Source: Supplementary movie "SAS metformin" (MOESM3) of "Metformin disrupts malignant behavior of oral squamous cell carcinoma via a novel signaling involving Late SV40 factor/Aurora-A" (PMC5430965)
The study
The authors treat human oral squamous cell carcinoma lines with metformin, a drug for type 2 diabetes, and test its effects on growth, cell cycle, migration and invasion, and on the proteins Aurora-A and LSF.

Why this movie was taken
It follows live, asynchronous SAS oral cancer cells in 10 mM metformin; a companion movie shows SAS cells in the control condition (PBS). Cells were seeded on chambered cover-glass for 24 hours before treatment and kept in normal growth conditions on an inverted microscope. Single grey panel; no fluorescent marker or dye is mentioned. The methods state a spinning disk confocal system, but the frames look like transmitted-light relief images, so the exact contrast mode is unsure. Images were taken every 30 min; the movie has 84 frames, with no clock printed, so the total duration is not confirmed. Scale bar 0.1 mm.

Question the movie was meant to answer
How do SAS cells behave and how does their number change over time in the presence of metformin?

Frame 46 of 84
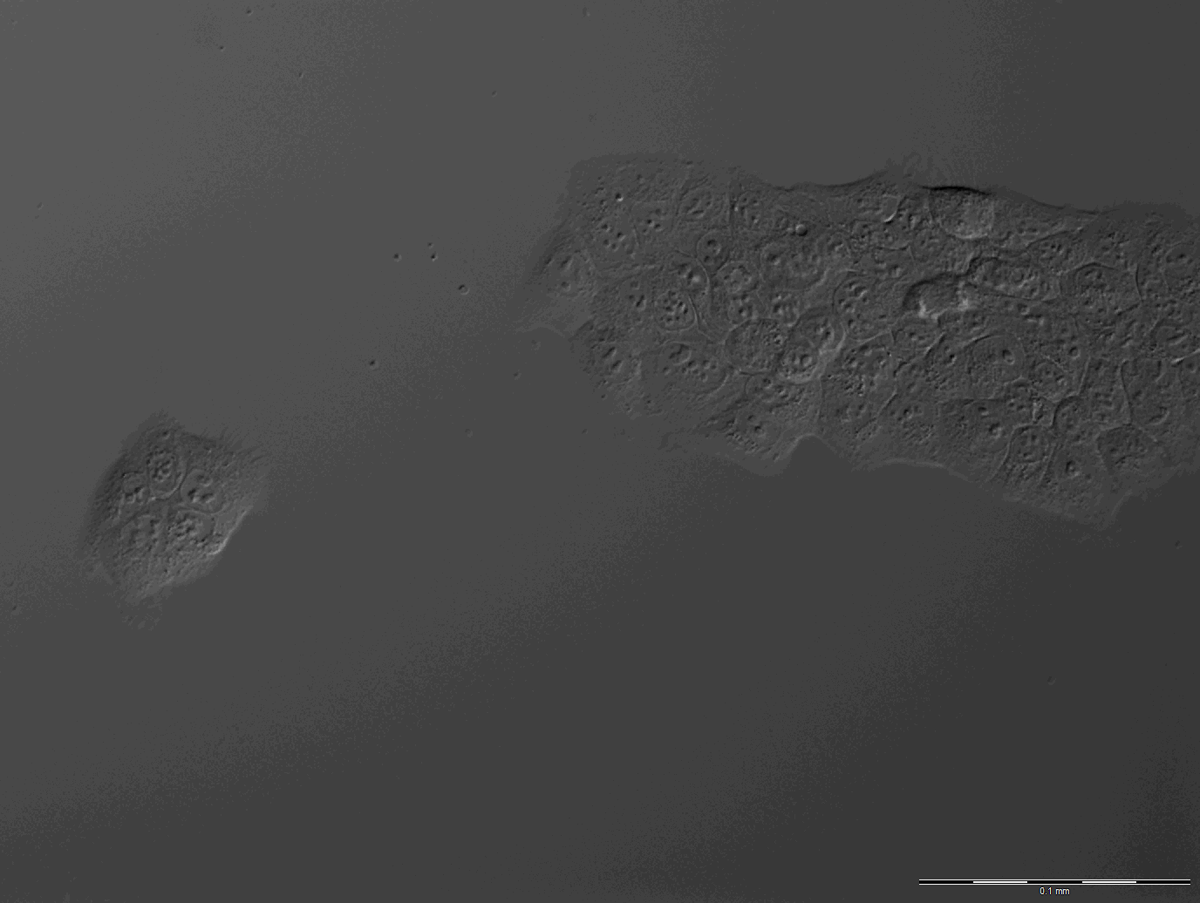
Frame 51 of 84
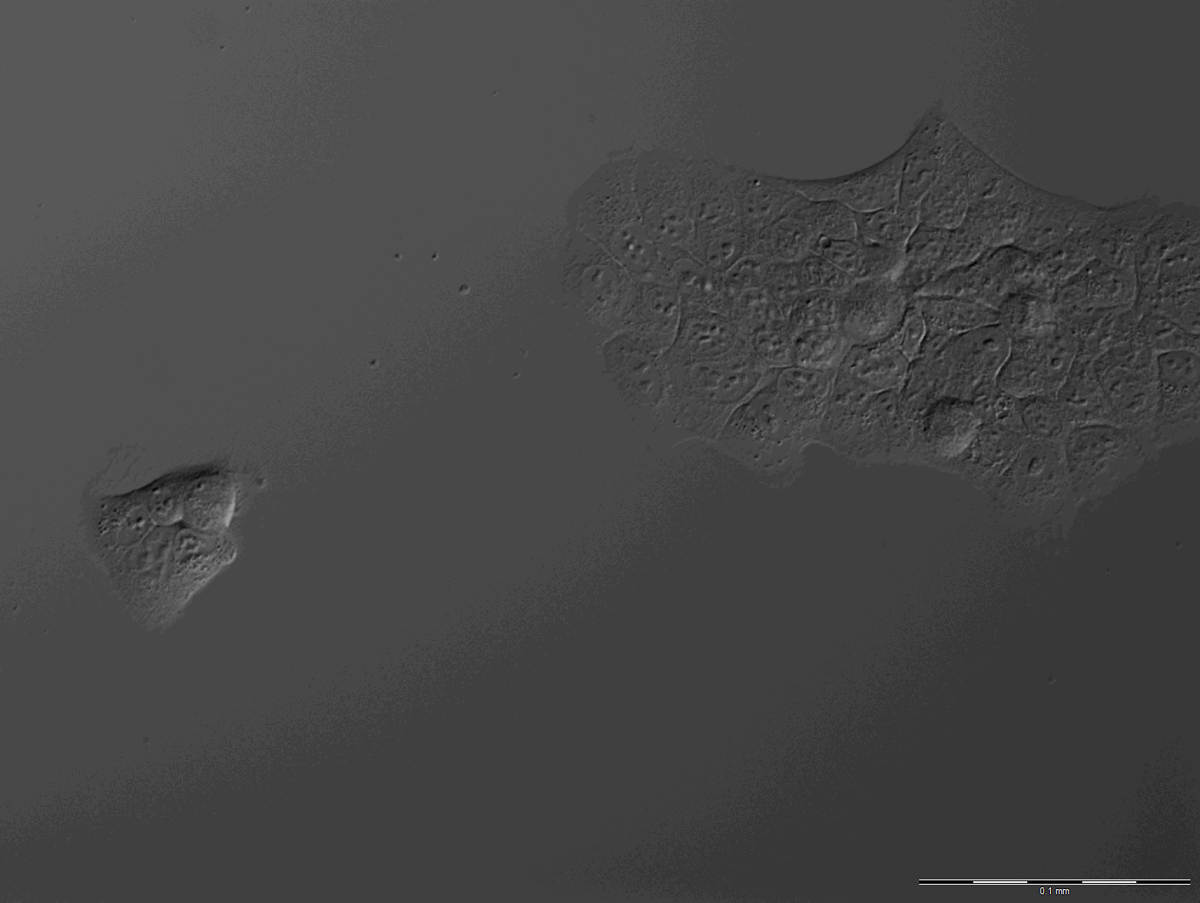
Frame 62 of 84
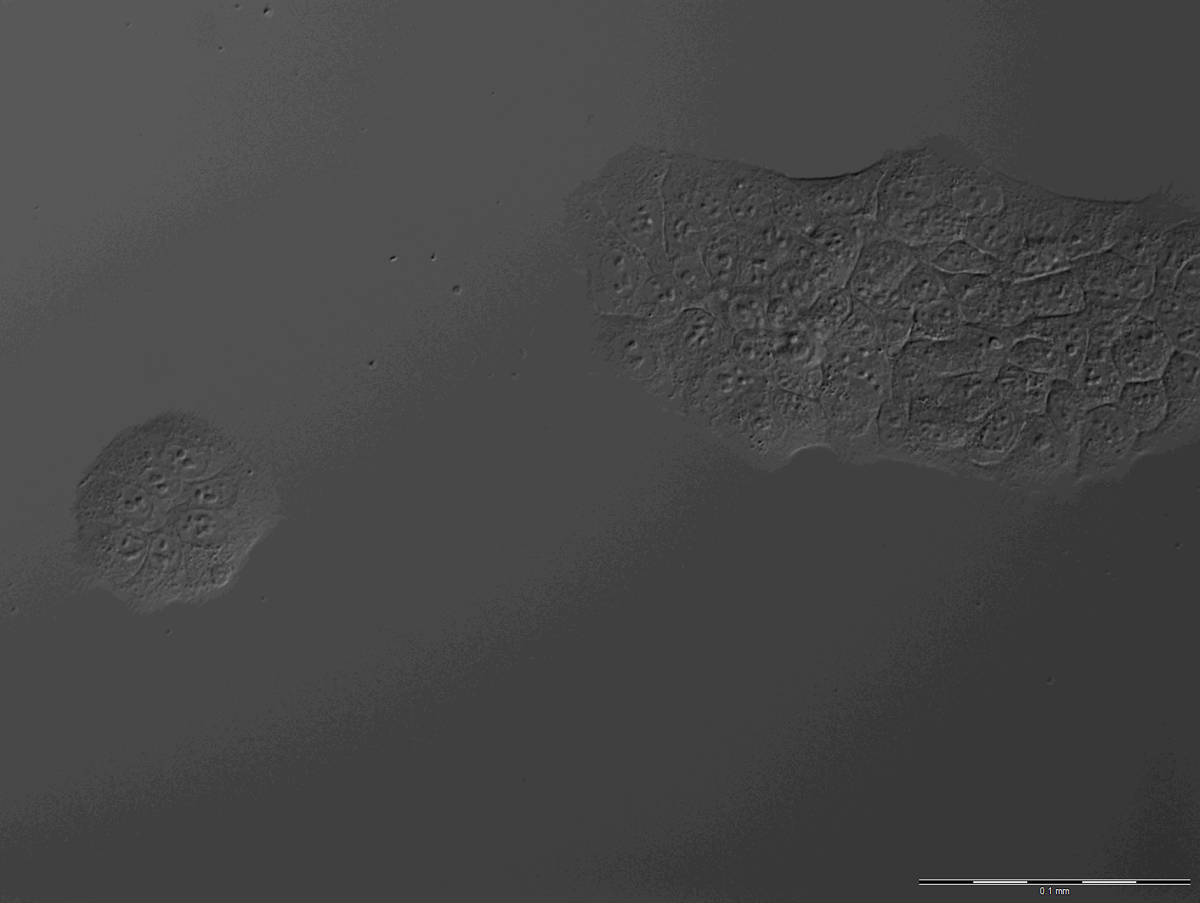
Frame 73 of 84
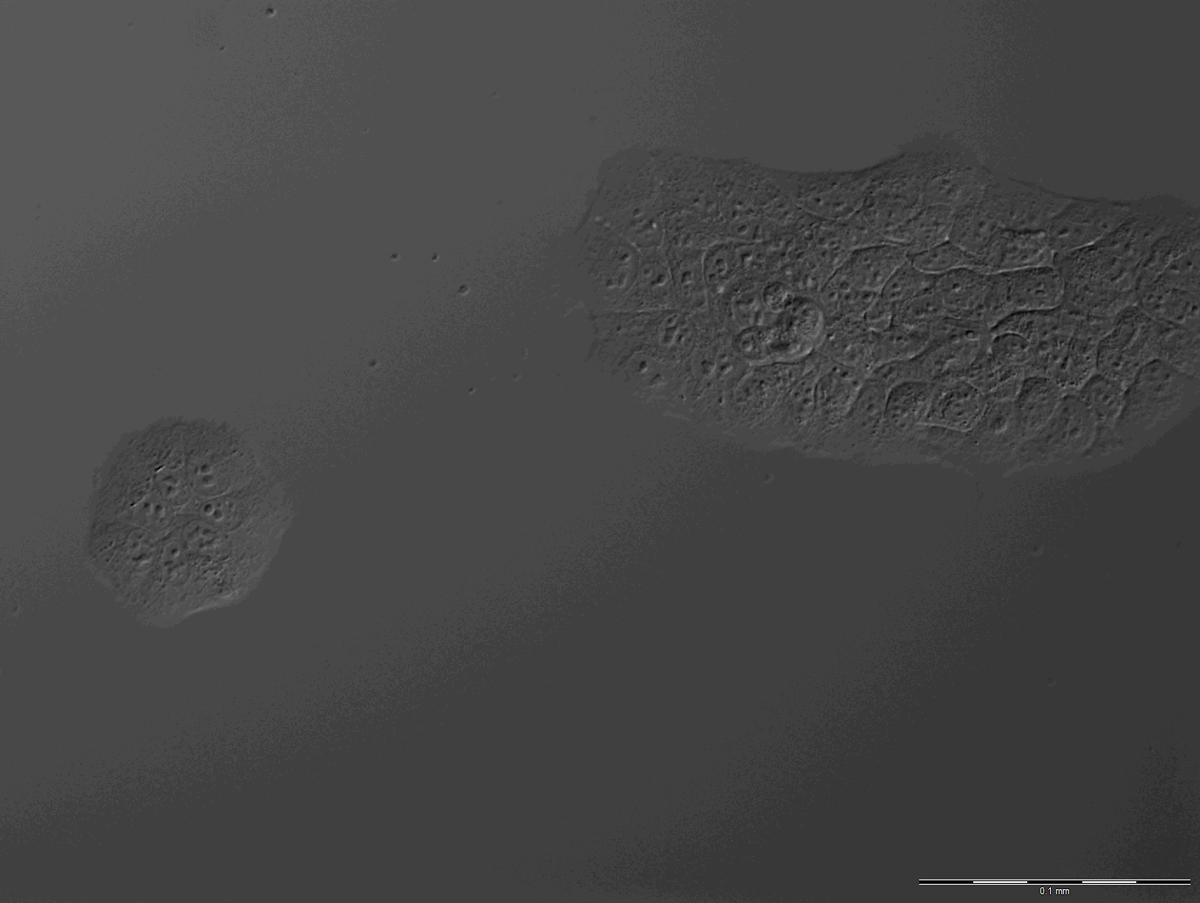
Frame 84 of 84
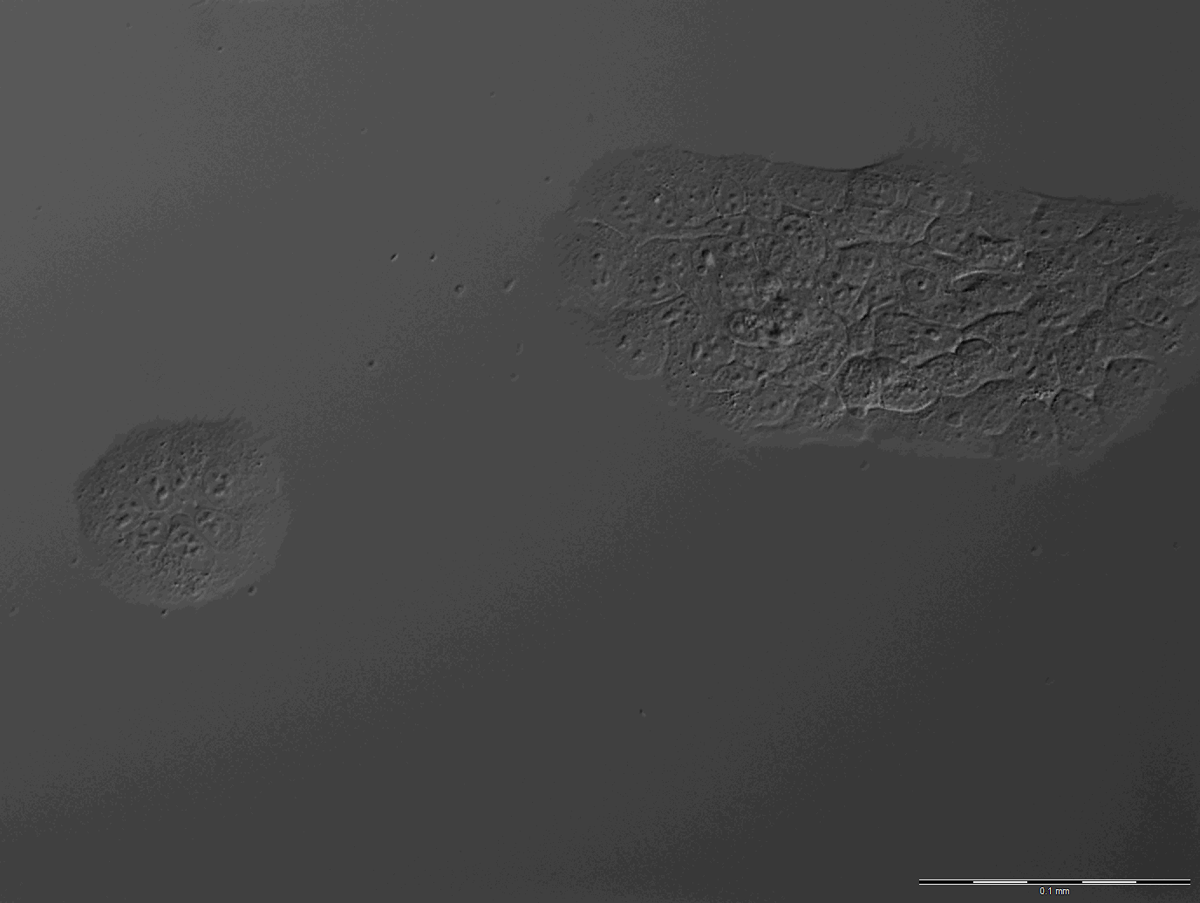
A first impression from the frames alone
Two unconnected islands stop moving within about the same few hours. Seen: until about frame 48 the small island wanders and changes shape, and the sheet's free end shifts by tens of µm. From about frame 50 the free end stays almost in place, with only small advances. From about frame 57 the small island is near-circular and stays put to the end. The islands share no contact and differ greatly in cell number, so crowding or junction maturation in one cannot easily explain both. Inference: a shared cause such as cumulative metformin energy stress, medium depletion or acidification, or light exposure may cross a threshold at about 24-28 h. The early hours in the same drug were vigorously motile, so the effect would be delayed rather than immediate. With only two islands, coincidence is possible.

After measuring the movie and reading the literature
One cell island and one sheet slow down
In one movie of metformin-treated oral cancer cells, a small wandering island and the edges of a separate sheet all quieted within about ten frames of each other, but one of three drug-free edges did so too and no matching drug-free island exists, so the cause cannot be told.

The test that would settle the cause, isolated PBS islands of matched size, is missing: the PBS small island starts to join the sheet by about frame 18. A finer step-versus-trend test was not run because calls ended. The quieting below is seen; its cause is untested.

One small island of SAS cells and the edges of one sheet slow late in the metformin movie. The island travels 8.6-17.3 um per frame up to frame 48, 4.8 in frames 49-57, then about 1.6. Its centroid speed changes at frame 52 and its rim at 57 (CI 56-57). It ends near-round, with about seven cells, but not inert: interior texture still shifts 3-4 um per frame.

The sheet's left end changes weakly at frame 49 (CI 37-55), its top edge at 48 and its bottom edge at 58. So 4 of 4 metformin segments slow within ten frames, the three sheet edges belonging to one object. Island rim and left end are eight frames apart, island centroid and left end only about three. That is loose agreement and does not rule out a shared cause.

In PBS, 1 of 3 edges does the same (top, frame 57, CI 55-57). The left end and bottom show no late change-point, though the left end's last ten-frame shift is low, 3.8 um. PBS interiors also slow, while coverage rises from 0.16 to 0.69. PBS outlines are more jagged, so slowing could be hidden.

I lean to independent local causes (about 50%). In the island, the final rim drop follows a cell rounding at frame 54 and an area jump, but only 1 of 3 roundings was followed by settling, and the slowing began earlier. A large compact colony was already slow in frames 1-13. In the sheet, coverage is flat from about frame 13 while rounded dividing cells appear to about frame 55 and interiors slow gradually, as crowding would give. A delayed metformin effect (20%) and a shared medium, light or incubation effect (20%) remain open. The 24-28 h timing is unsafe: the published 24 h control panel resembles frames 69-71.

The paper shows stills (Fig. 1D) and endpoint migration (Fig. 2), with no motility time course found. Metformin slowing over 12-24 h is known in A549 and hepatocellular cells, and shape-dependent colony motion in T84. What is left as new is one island's time course.

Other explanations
A. Delayed shared metformin effect (about 20%). For: 4 of 4 metformin segments slow at f48-58 versus 1 of 3 PBS edges; the island's first slowing (f49-57) starts when the sheet's left and top edges change; coverage is flat in metformin after f13 but rises 0.16 to 0.69 in PBS. Against: change-points spread over 10 frames; coverage was already flat by f13; interiors slow gradually from the start; the compact colony was slow in f1-13; one PBS edge changes at f57. The two movies have different layouts, so 4/4 versus 1/3 is not a test of drug.
B. Shared non-drug cause such as medium, light or incubation (about 20%). For: PBS top edge changes at f57 (3.88 to 1.41), the island's rim frame; PBS interiors slow (left 4.5 to 3.2, right 5.3 to 2.6 um/frame); PBS left-end shift falls to 3.8 um in the last window, start f71. Against: 2 of 3 PBS edges show no late drop (left end f9, 2.59 to 3.52; bottom f10, 0.54 to 2.21); left-end ten-frame shift is still 7.0-8.5 um from f50-64; coverage keeps rising. Crowding could explain PBS interior slowing.
C. Artefact (about 5%; other causes 5%). Drift is small and corrected, and the island arrest is visible by eye. PBS outlines are more jagged because the classifier was trained only on metformin frames, so PBS slowing could be hidden. No separate noise floor was measured.

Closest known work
Nearest opened: PMC13642031 (passages): A549 cells, scratch closure slowed by metformin, significant at 12 h, marked at 24 h, persisting in mitomycin C. Same: time-dependent loss of motility. Different: scratch wounds, not islands.
PMC6391381 (passages): hepatocellular wound advance reduced about 30% or 60% at 24 h by 1 or 5 mM metformin, plus single-cell velocity by time-lapse. Different cells, no island arrest.
PMC9943890 (passages): free T84 colonies; a near-circular colony rotates coherently with little radial movement, a less circular one moves less coherently. Larger colonies, no drug; rotation was not measured here.
PMC5430965 (source, opened): same cells and drug, endpoints only.
Abstracts only: PMC7174381, contact-inhibition model of colony growth; PMC12918956, crowding and jamming.
Left as new: only the time course of one island and one sheet in metformin.

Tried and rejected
Two threshold segmentations failed on the quantised background; a random forest gave no output; a boosting model was unavailable. An extra-trees classifier gave good metformin outlines and more jagged PBS ones.
Measurements against or not supporting my reading: ten-frame rim shift of the island does not separate early from late cleanly (2.4-7.8 um starting before f57, including 2.4 at f29; 2.4-3.1 from f57), probably because median masks blur a moving island; circularity rose only from about 0.50-0.53 to 0.55-0.56, so rounding rests on images; the sheet's left end was already quiet at about f7-12 (mostly 2.3-3.9 um/frame), so quiet there is not unique to late frames; the island slowed by centroid at f52, before the f54 rounding; the sheet bottom edge overlaps the island in time.
I withdrew my earlier wording that the two settle 'hours apart' because of the f52 centroid result.
Not run: edge sections and step-versus-trend fit (calls ended).

